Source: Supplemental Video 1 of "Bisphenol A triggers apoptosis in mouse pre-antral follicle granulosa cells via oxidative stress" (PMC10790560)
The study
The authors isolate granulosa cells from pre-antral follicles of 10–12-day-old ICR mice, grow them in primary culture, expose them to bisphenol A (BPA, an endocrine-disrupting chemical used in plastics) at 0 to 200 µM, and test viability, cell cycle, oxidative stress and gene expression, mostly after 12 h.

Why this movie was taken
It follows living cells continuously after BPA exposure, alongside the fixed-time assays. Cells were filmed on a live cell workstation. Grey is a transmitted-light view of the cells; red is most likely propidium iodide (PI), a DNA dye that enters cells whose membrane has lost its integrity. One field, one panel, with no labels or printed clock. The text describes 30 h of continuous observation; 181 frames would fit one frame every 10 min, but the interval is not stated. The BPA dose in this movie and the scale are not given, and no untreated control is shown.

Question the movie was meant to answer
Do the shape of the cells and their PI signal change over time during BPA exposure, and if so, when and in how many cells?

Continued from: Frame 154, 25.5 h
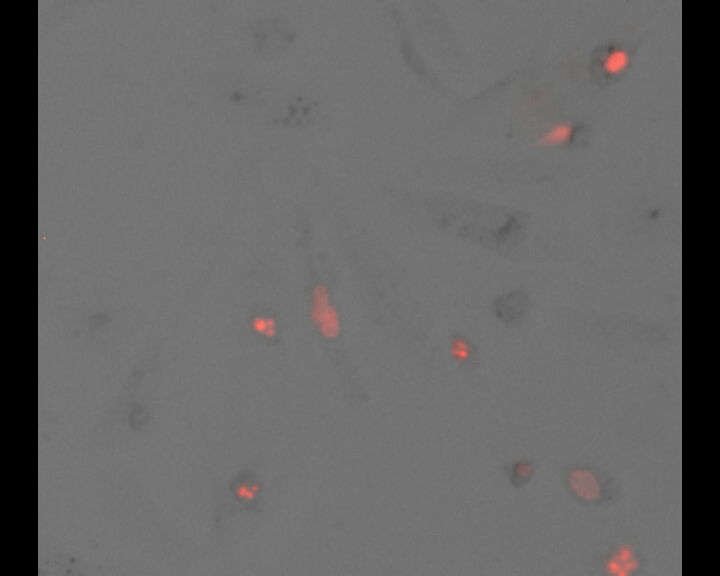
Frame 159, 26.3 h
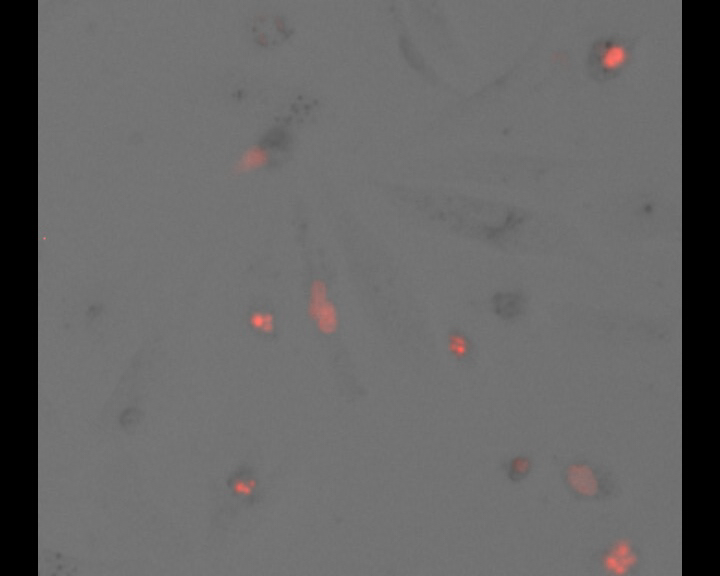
A ninth granulosa cell is probably losing its membrane: the cell near the top edge, left of centre, takes up faint PI at 26.3 h, having excluded it at 26.2 h. Its pale disc first broke into dark granules around a clear centre between about 25.7 and 26.0 h, so internal collapse seems to come shortly before leakage. The PI lies in several weak patches rather than one oval, which hints at fragmented chromatin, but one faint frame cannot settle that or fully exclude passing debris.

The disc-shaped cell below the granular one shrinks slightly and turns lumpy by 26.0 h without admitting PI. Blebbing or cytoplasmic collapse is likely, strengthening the suspicion that it is dying. The granular cell itself still excludes PI, and the corpse joined to the lower-left cell regains none, so its DNA loss is lasting.

The streaked corpse at upper right is gone by 25.7 h, and a similar blurred body crosses the upper-left granules only at 26.3 h. Both fit loose dead cells drifting in the medium, so I don't count them.

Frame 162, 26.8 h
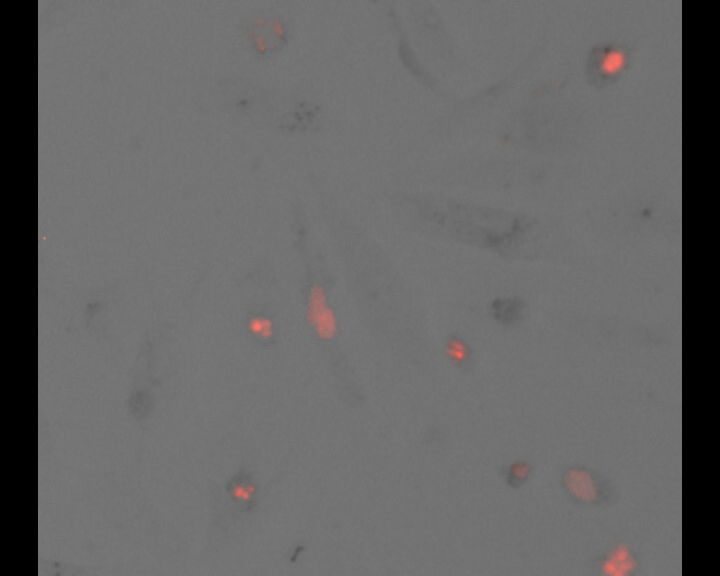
The ninth granulosa cell's death is now confirmed: PI remains in the cell near the top edge and strengthens over about half an hour, which rules out passing debris. The signal forms separate patches and arcs around an unstained centre, unlike the sixth cell's evenly filled nucleus. One possibility is chromatin condensed against the nuclear envelope, as seen in apoptosis elsewhere; nuclear fragments pushed around a vacuole would look similar.

The blurred corpse over the upper-left granules is gone by 26.5 h. The granules remain without PI, confirming that it was only drifting past. No other attached cell admits PI. The lumpy cell below the granular one still excludes it, so its membrane has held for at least 45 min after it turned lumpy.

At lower left, the spindle-shaped cell and its PI-negative corpse move together past anchored neighbours, so the cell is carrying the corpse. Engulfment explains this well; a corpse stuck to its surface would travel the same way.

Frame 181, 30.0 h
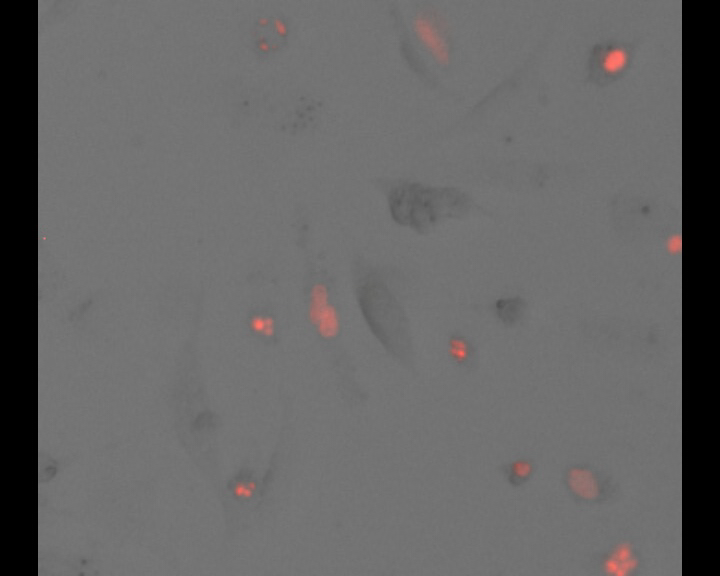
A tenth granulosa cell loses its membrane: a thin, spread cell near the top, beside the narrowed one. It excludes PI at 29.0 h, admits a trace at 29.2 h and brightens in place for about 40 min, unlike a corpse drifting in. PI fills one smooth, elongated nucleus, and no contraction comes first, so this death looks necrotic and shape gave no clear warning.

Two more cells enter the collapse that preceded earlier deaths. The thin cell beside the central corpse narrows into a dark spindle by 29.0 h and then shortens; the granular cell right of centre, spread through 29.5 h, is a lumpy mass by 30.0 h, probably as actomyosin tension overcame its adhesions. Both exclude PI, as does the shrunken cell below.

The ninth cell's PI resolves into peripheral bodies, supporting condensed or fragmented chromatin. The lower-left cell spreads and migrates toward the second corpse, keeping the PI-negative corpse within its outline, which strengthens engulfment.

Eight of ten timed membrane failures came after 17.5 h and only one in full view before 12 h, so a 12-h PI reading would miss most. In bovine granulosa cells a high BPA dose raised caspase-9 activity at 12 h and was lethal by 48 h [PMC9650025], but without a control BPA's contribution here remains unproven.

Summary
Granulosa cells normally surround and feed the oocyte; here they survive as a thin, attached layer whose intact membranes exclude PI. At 0 h no nucleus admits PI, and the living cells keep moving their granules and remodelling their shapes for many hours. One attached cell contracts at 6.3–6.8 h and admits PI by 7.0 h; a second follows by 15.0 h. From about 16 h contractions cluster, and eight more membranes fail between 17.5 and 29.2 h.

Most dying cells first withdraw their edges and become compact, probably as actomyosin tension overcomes failing adhesion. Later the membrane ruptures, PI reaches the DNA, and the cytoplasm often loses contrast, probably by leaking out. Contraction followed by fragmented chromatin fits apoptosis ending in secondary necrosis in several cells; others keep smooth nuclei and look more necrotic, and the tenth admits PI while still spread. A loose corpse at lower left loses its PI between about 10 and 22.5 h and is then carried by a living cell, probably after engulfment. By 30.0 h, two more cells have collapsed without PI, while others remain spread.

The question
Yes: both shape and PI signal change, mostly late. I could time ten membrane failures, at about 7.0, 14.8, 17.7, 19.3, 19.5, 22.7, 24.0, 25.0, 26.3 and 29.2 h. An eleventh probably occurred near 9.7 h at the top edge, mostly out of view. The frames at 9.2, 18.8, 24.8 and 30.0 h show the accumulation. Shape change usually came first, so PI undercounts cells in trouble.

The movie answers when clearly, but how many only partly: thin borders prevent a reliable total, so I cannot give a percentage. Loose corpses inflate raw PI counts, and a corpse that loses its DNA drops out of them. Without a control or known dose, it cannot show that BPA caused these deaths.

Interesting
1. Dead nuclei differ: some PI-positive chromatin is fragmented, while the central, sixth and tenth cells keep smooth nuclei. BPA, or culture itself, may trigger more than one death pathway. The difference is clear, the pathways uncertain. Test with a caspase-3/7 reporter and annexin V alongside PI, with caspase or necroptosis inhibitors.

2. The delay from shape change to rupture ranges from under an hour to about 21 h in the rounded lower-right cell, and the tenth cell showed no contraction at all. Membrane repair or energy reserves may differ between cells. The range is well supported, though the rounded cell was already compact at the start. Test by imaging mitochondrial potential, ATP and reactive oxygen species in single cells, with an untreated control.

3. Two corpses have opposite fates. The first dead cell keeps its PI for about 23 h, while the lower-left corpse loses over 99% of it in about 12 h, then joins a spread cell and travels with it. Non-professional phagocytes such as epithelial cells can engulf corpses [PMC5712531], and phagocytes digest corpse DNA with lysosomal DNase II [PMC3596287], so a granulosa cell may be clearing its dead neighbour despite BPA. Fading and shared movement are clear; engulfment is probable, since the corpse could lie on top and lose DNA to free nucleases. Test by feeding pH-sensitive, labelled apoptotic cells to cultures with and without BPA, with an engulfment inhibitor and confocal sections.

